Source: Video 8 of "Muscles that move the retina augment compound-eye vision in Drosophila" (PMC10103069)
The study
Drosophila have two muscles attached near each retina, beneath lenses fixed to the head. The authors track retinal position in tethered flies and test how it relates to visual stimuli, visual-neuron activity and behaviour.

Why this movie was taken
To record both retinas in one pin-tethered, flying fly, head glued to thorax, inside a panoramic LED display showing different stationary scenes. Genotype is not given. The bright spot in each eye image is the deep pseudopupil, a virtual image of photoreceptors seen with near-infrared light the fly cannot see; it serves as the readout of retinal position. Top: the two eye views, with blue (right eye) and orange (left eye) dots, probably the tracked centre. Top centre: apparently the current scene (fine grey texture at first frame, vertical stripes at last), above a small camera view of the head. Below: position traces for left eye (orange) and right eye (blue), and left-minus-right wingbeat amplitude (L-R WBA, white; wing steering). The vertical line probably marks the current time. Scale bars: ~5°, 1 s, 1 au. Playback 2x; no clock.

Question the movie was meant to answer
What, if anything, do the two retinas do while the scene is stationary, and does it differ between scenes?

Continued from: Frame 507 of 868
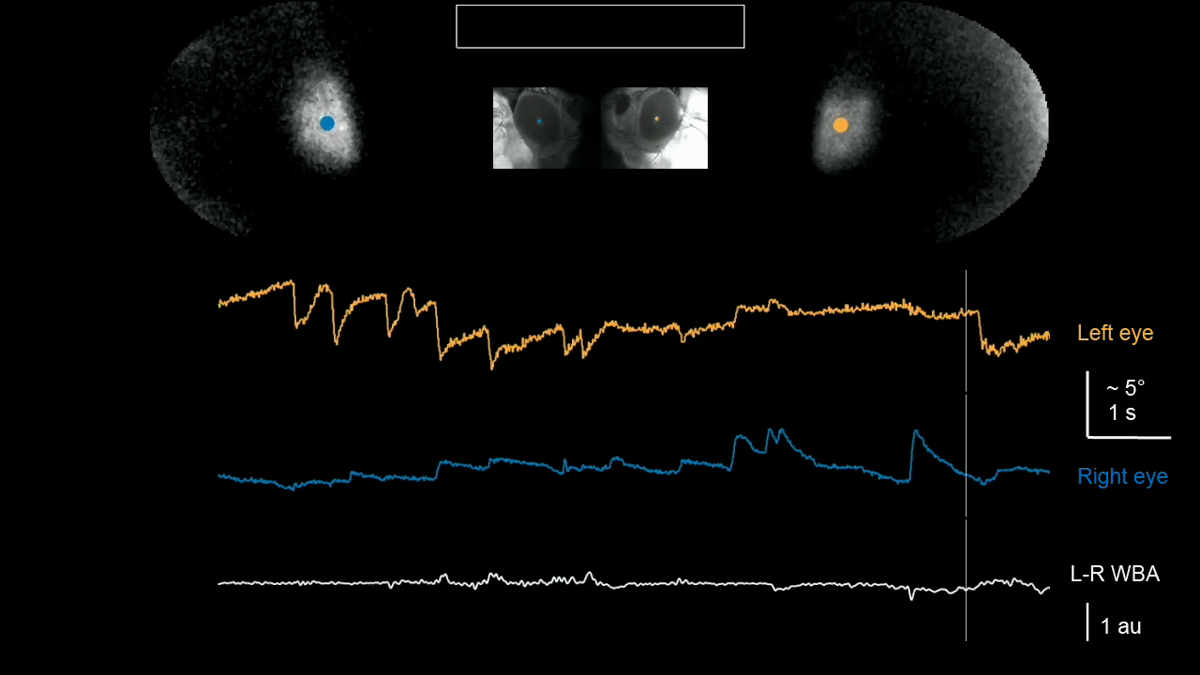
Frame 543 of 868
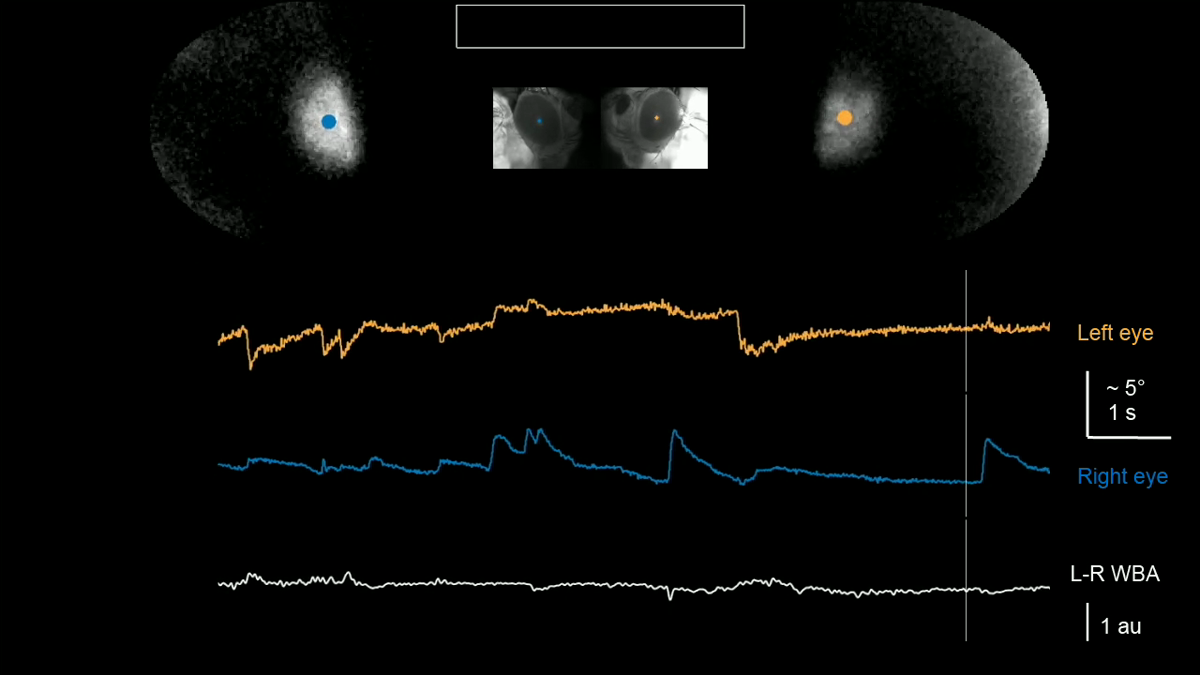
In continuing darkness both retinas quieten after one left burst, so the lack of a visible scene does not by itself force constant drift or sawtooth. The left retina jumps about 3° outward, regains roughly half within 0.5 s, then slows and holds for nearly 2 s about 1.3° lateral to its start, with its pseudopupil shifted to match. The left pseudopupil also climbs by about 1.5° over this stretch while the right stays low, so one retina can begin to recover height in the dark without any light. A burst followed by partial elastic recoil and a changed level of sustained tone probably explains the new position.

The right retina steps only about 1° outward, roughly 0.2 s later, which suggests a delayed or separate command rather than one simultaneous bilateral burst. It then settles inward, near its level before the last large flick, supporting recoil toward a repeatable resting point. It waits there before the next flick, so arrival alone does not trigger a burst.

Wingbeat difference rises slowly by about 0.3 au around the left jump, which fits the weak side-specific link, but it outlasts the jump itself and could be coincidental.

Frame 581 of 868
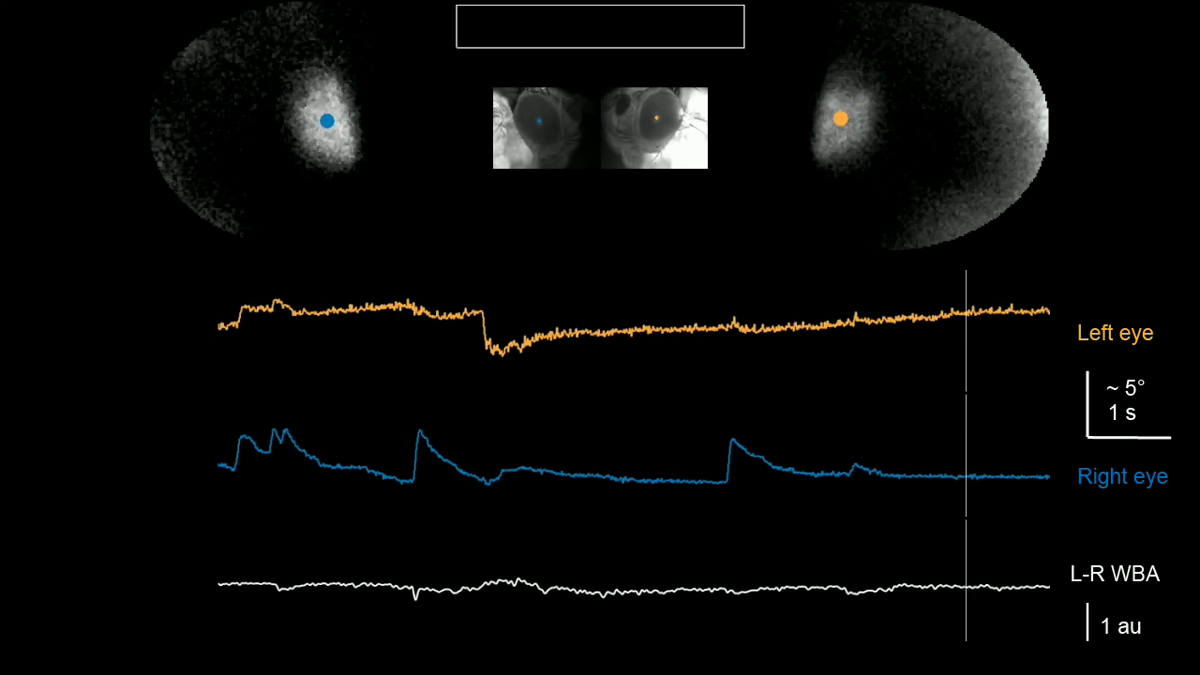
In continuing darkness the right retina fires two isolated outward bursts, while the left slowly returns to its earlier gaze. The right jumps about 3.2° within roughly 0.1 s, recovers most of that in under a second, then flicks about 0.8° some 1.5 s later and settles within 0.5° of its starting level. This again fits brief contraction of one muscle followed by recoil toward a repeatable resting position.

The left retina makes a brief inward blip of about 0.5–0.8° with each right flick. This is the conjugate direction again, so weak shared drive is possible, though so is mechanical jostling.

The left retina also creeps inward by about 1.3°, its pseudopupil moving medially, and horizontally regains its position from before its last burst. The lateral offset I credited to changed sustained tone was therefore temporary. Because it held for about 2 s before this drift, slowly shifting tone still fits better than one smooth elastic decay.

Wingbeat difference dips by only about 0.1 au at the large flick and 0.15 au at the small one. The direction keeps the side-specific link to steering alive, but the dip does not grow with the retinal burst.

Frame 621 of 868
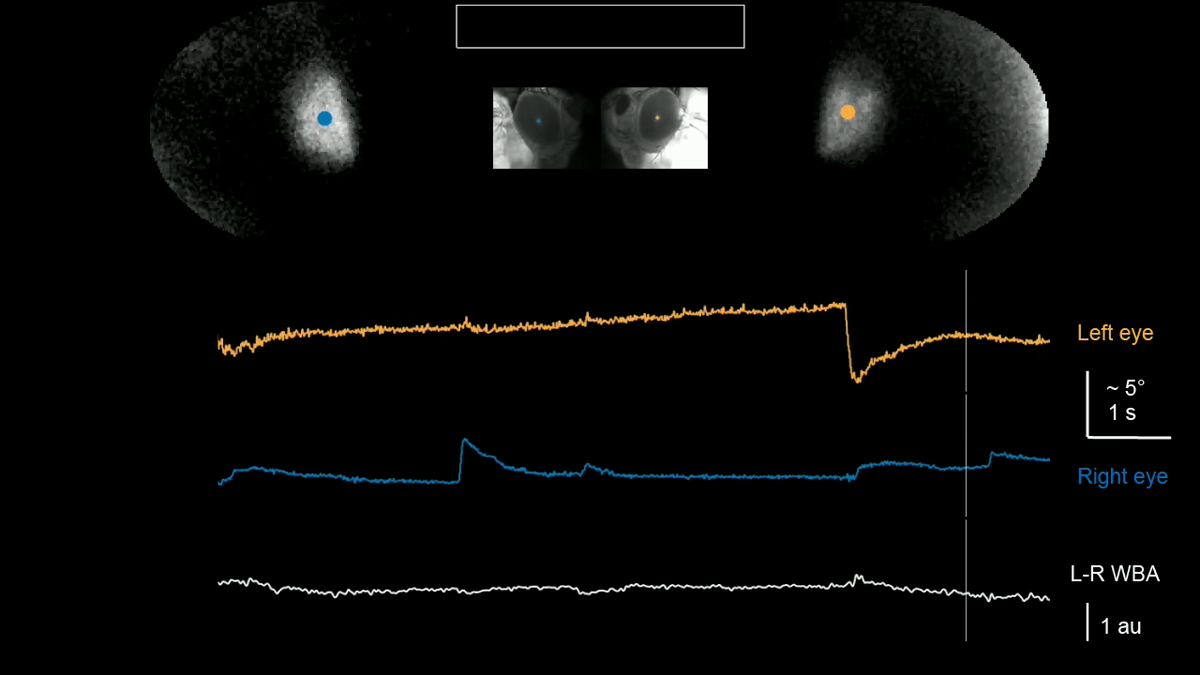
In continuing darkness, the left retina's slow inward creep ends in another large outward burst, and the right retina joins it after a short delay. The left creeps about 0.5° further medially, then jumps roughly 5.7° laterally in just over 0.1 s. It regains about 3.5° over 1.3 s, decelerating, so its pseudopupil remains more lateral than before. It also stays about 1.2° higher, so the burst moves the retina along two axes. Strong contraction of one muscle followed by viscoelastic recoil probably explains most of this. The recovery stops short, which simple recoil would not predict, so residual outward drive or reduced opposing tone is likely.

The right retina steps about 1° outward roughly 0.1 s after the left begins and largely holds for over a second, unlike its own decaying flicks. This repeats the delayed mirror-image pairing of the previous left burst. Linked but separately timed motor commands fit better than brief mechanical jostling.

Wingbeat difference rises briefly by about 0.3 au and then sags, modestly supporting the weak link to left bursts.

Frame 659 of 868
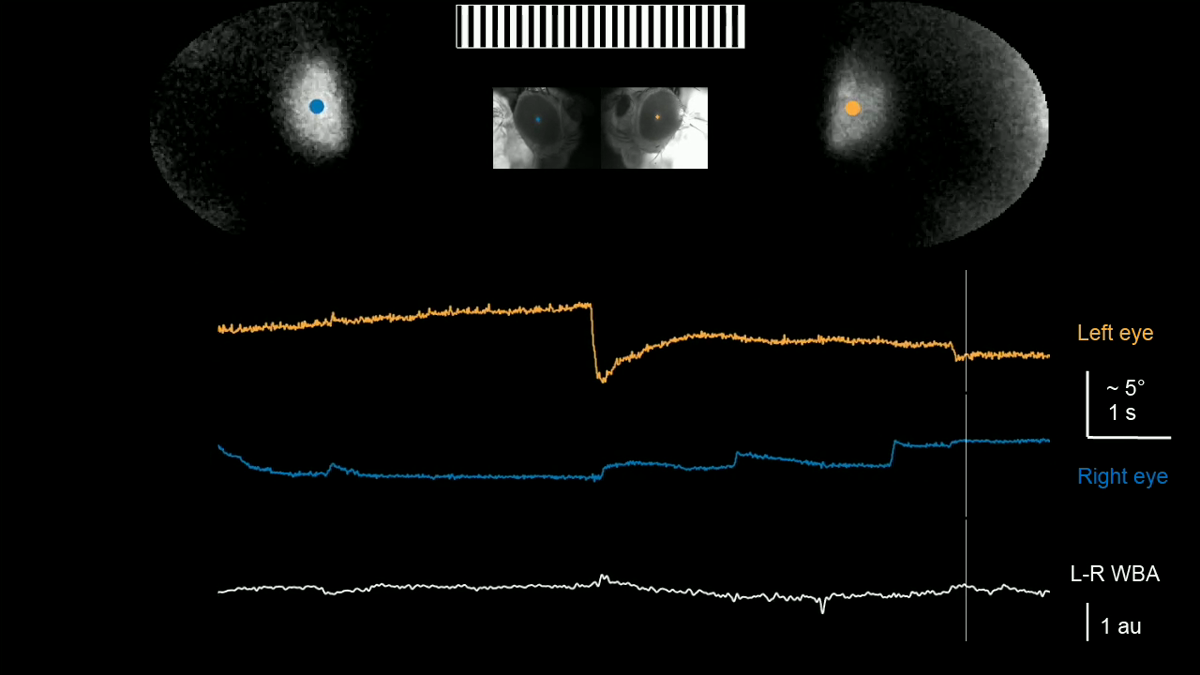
When stationary stripes replace darkness, both retinas shift upward at once and then step laterally and hold, which probably reflects visual drive returning. Before the switch, a right outward step of about 1.1° decays over roughly 1 s, as other dark flicks did. At the switch itself, within at most 0.16 s, both pseudopupils rise about 1.5° with almost no horizontal change and stay up, while wingbeat difference dips briefly by about 0.4 au. The two retinas and the wings thus respond together to the new scene. Fast muscle drive could do this; so could the photoreceptors' own contraction to light, which is known to be rapid (PMC8944591), though a lasting bilateral offset needs more than a twitch.

Some 0.8 s after the stripes appear, the right jumps nearly 2° outward, keeps about 1.5° of it and rises about 1.4° further. About 0.7 s later both retinas step outward almost together, the left by about 1° and the right by 0.4°.

Similar bursts thus now leave lasting offsets. Contrast may let motion-sensitive circuits oppose recoil by sustaining muscle tone. However, the left was already nearly steady before the stripes, so a chance lull remains possible.

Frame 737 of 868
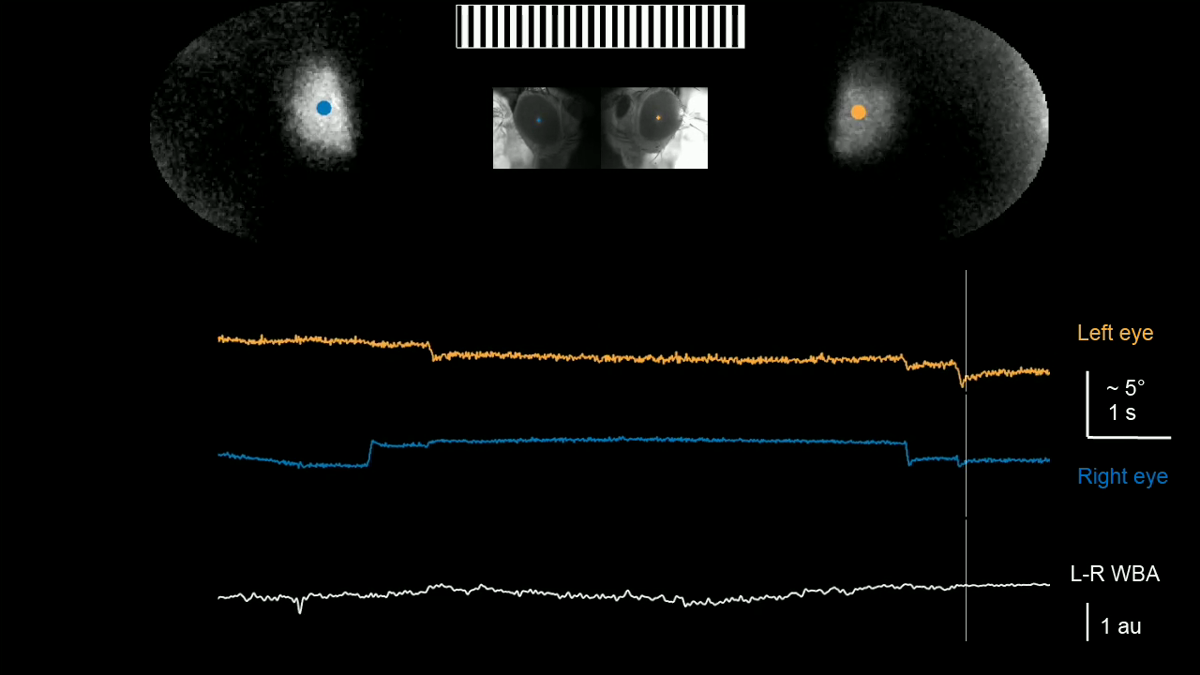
Facing the stationary stripes, both retinas hold steady for about 5.7 s, longer than any shared lull in darkness, then jump together toward the fly's left. The long hold strengthens the case that visible contrast stabilises gaze, though a chance lull still can't be excluded.

The right retina snaps about 1.7° inward in under 0.1 s, overshoots and settles about 1.2° from its start, while the left steps about 0.5° outward. Some 0.65 s later the left jumps about 1.7° outward and recovers much of it, with a 0.5° inward flick on the right. Both pairs are conjugate, opposite in direction to the clear conjugate shift seen in darkness, so paired motor commands probably work both ways.

The right retina's inward movements were mostly slow before. This speed and overshoot suggest contraction of the opposing muscle rather than passive recoil, though sudden release of tone is possible.

Wingbeat difference sags by about 0.5 au and recovers while both retinas hold, then stays smooth through both jumps, so slow steering and retinal jumps can dissociate.

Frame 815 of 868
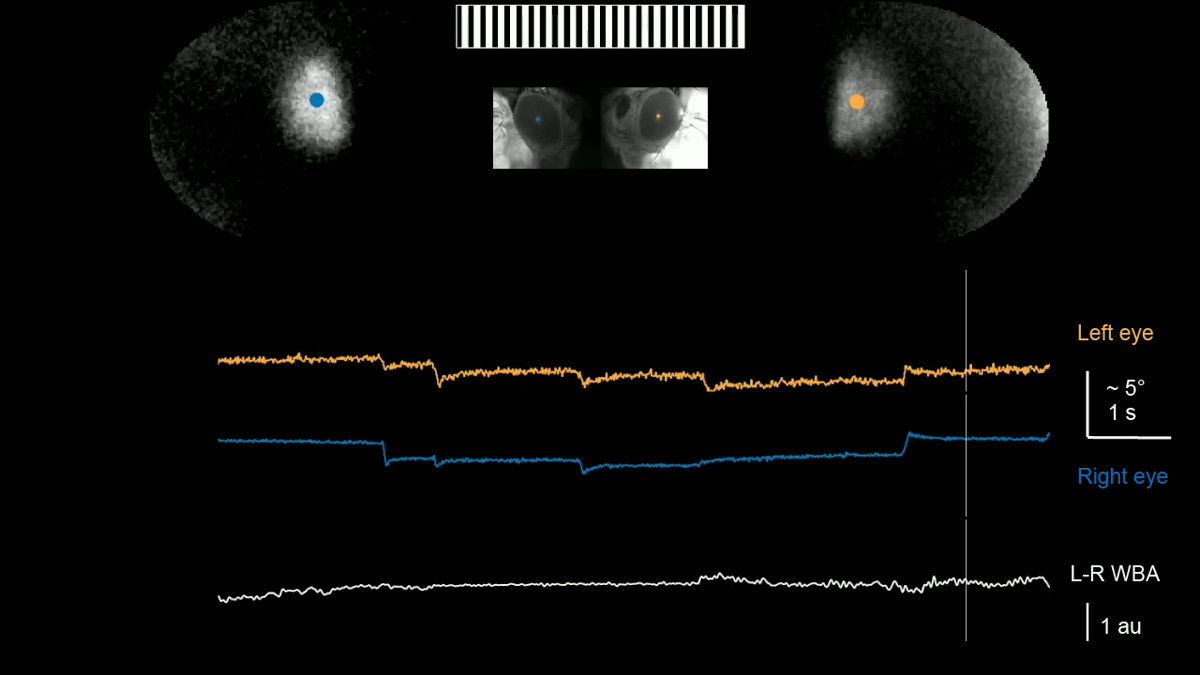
Facing the stationary stripes, both retinas make small coordinated jumps separated by near-stillness, so contrast may stabilise gaze between jumps more than suppress them. About 1.7 s after the last pair, both jump roughly 1° toward the fly's left and partly recover. Some 1.5 s later the left steps about 1.1° outward while the right moves only about 0.5° outward, a weak mirror-image pair with a 0.2–0.3 au wingbeat rise. In the same instant both retinas rise and stay up, the left by about 2.5° and the right by about 1°, the interval's largest movement. The scene has not changed, so this shared lift is probably a motor command rather than a response to light. Both then creep slowly toward the fly's right.

After 2.4 s, the left jumps inward by about 1.2° and the right outward by about 1.6°, with a further rise of about 0.6° in both, returning the right near its earlier long-held horizontal position. The same fly thus shifts gaze conjugately both ways in one scene, strengthening the case for flexible bilateral motor commands. This jump follows the preceding drift, so it is not a nystagmus-like reset.

The lift far exceeds the sideways step it accompanies, so the two muscles probably combine to move the retina along another axis.

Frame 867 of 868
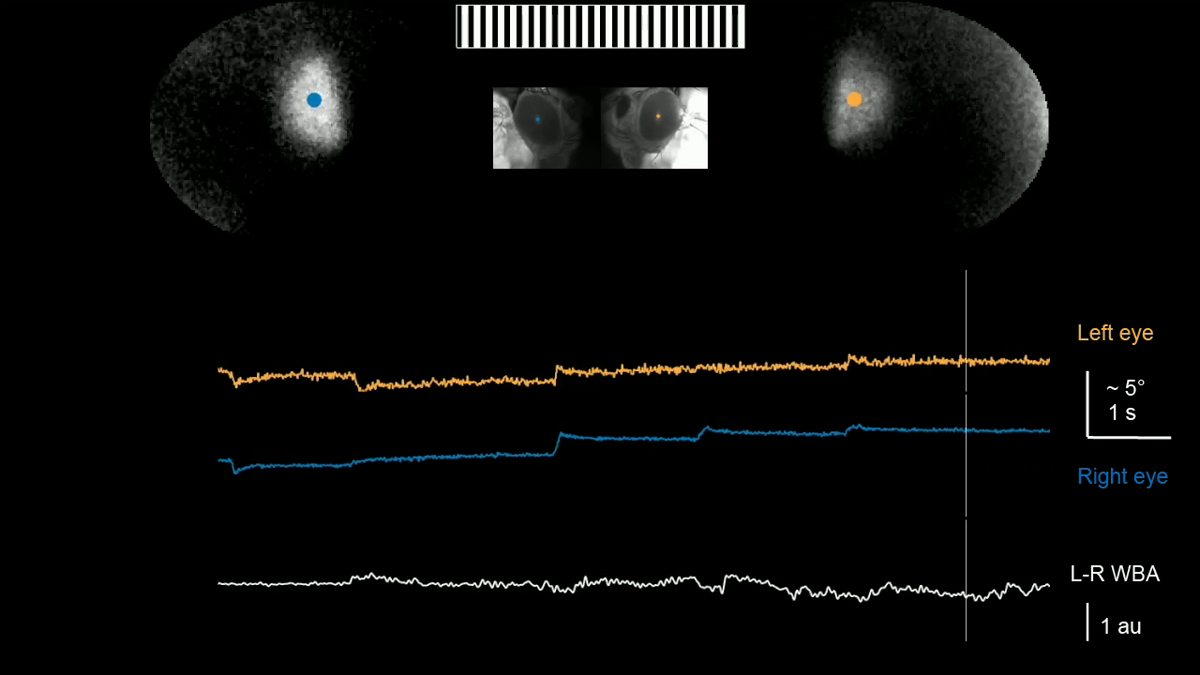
Facing the stationary stripes, the retinas finish a staircase of small jumps toward the fly's right, again with near-stillness between them. About 1.8 s after the last jump, the right retina steps about 0.8° outward almost alone and keeps half of it. Some 1.7 s later the left jumps about 0.7° inward as the right moves about 0.6° outward, both partly recovering before holding steady for over a second. The left is now back near its earlier long-held horizontal position, while the right sits about 0.7° beyond its own. Each burst probably ends in a new level of sustained tone, set separately for each eye. Vertically, the retinas remain about 1.3° (left) and 2.5° (right) below their level under texture, so recovery from the dark is still incomplete.

Wingbeat difference rises about 0.3–0.4 au shortly after the right-only step, then sags by a similar amount around the conjugate jump, with no consistent pairing.

Across the movie, the retinas move without scene motion. Slow drift appears in every scene, but large drift and the sawtooth appear only in darkness. One fly and one scene order cannot establish that contrast causes the difference.

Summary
Fly lenses are fixed to the head, but two muscles attached near each retina can slide the photoreceptors beneath them, swinging the lines of sight the opposite way. Steady gaze probably reflects balanced muscle tone and elasticity, jumps reflect motor-neuron bursts, and partial returns reflect recoil plus new tone. Times are about 0.08 s per frame, from the shift of the traces.

Facing texture (0 to about 21 s), both retinas mostly held still, with small jumps and slow drifts. In darkness they shifted medially by about 5° on each trace and downward by 8–9° on the same scale. From about 25 to 36 s the left retina made a sawtooth, snapping outward by up to 6° and creeping back. Activity then changed eyes, quietened, and returned as isolated bursts, including a 5.7° left jump near 48.6 s. When stripes appeared at about 51.4 s, both retinas rose about 1.5° at once, then stepped laterally, held for nearly 6 s, and made small, often conjugate jumps until 69 s.

Wingbeat difference was only weakly linked to these movements. In darkness it dipped with 9 of 10 right bursts (mean about 0.1 au) and rose slightly with most left bursts, so attempted turns tended to follow the lines of sight. Under stripes there was no consistent sign.

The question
The movie answers partly. It clearly shows that both retinas move while the scene is stationary, so scene motion is not required. Movements can involve one eye, be mirror-image, or be conjugate.

The scenes looked different. Texture (frames 1–261) and stripes (639–867) brought long holds with mostly 0.3–2° jumps and slow drifts. Darkness (263–637) brought larger excursions and the only sawtooth: the left trace travelled about 3° per second in darkness against roughly 0.3–0.6° in the other scenes, the right about 1.5° against 0.3–0.5°.

One fly, one scene order and quiet spells in darkness (543) leave the role of contrast unproven. The scenes also differ in brightness, and one right step and wing response came 0.6 s before the dark, so not every change near a switch was caused by it.

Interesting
1. The largest displacement was vertical, an axis the traces do not show. Both retinas sank in darkness (263–421), the left regained about 4° before any stripes, both jumped up at stripe onset (637–639), and both rose again with no scene change (775–779). The two muscles may set tone along this axis according to light or contrast, but internal commands can move it too. Photoreceptors' own contraction to light (PMC5584993) could add to the onset step. The shift is clear; its cause is uncertain. Test with two-dimensional tracking, uniform bright fields, randomised scenes and muscle silencing.

2. The dark sawtooth was mainly in the left eye, with a variable pace, and bursts later shifted to the right (335–507). Left bursts of similar size had a clear, delayed or almost no right partner. Each retina may have its own burst generator with flexible coupling. I am moderately confident of the independence, less of the mechanism. Record both sides' motor neurons in darkness and silence one side.

3. Similar jumps sometimes recovered and sometimes left lasting offsets (473, 621, 867). Separate burst and holding commands could explain this, as in vertebrate eye movements, but viscoelasticity could contribute. I am moderately confident. Compare returns after brief optogenetic motor-neuron pulses with spontaneous jumps, while imaging both muscles.

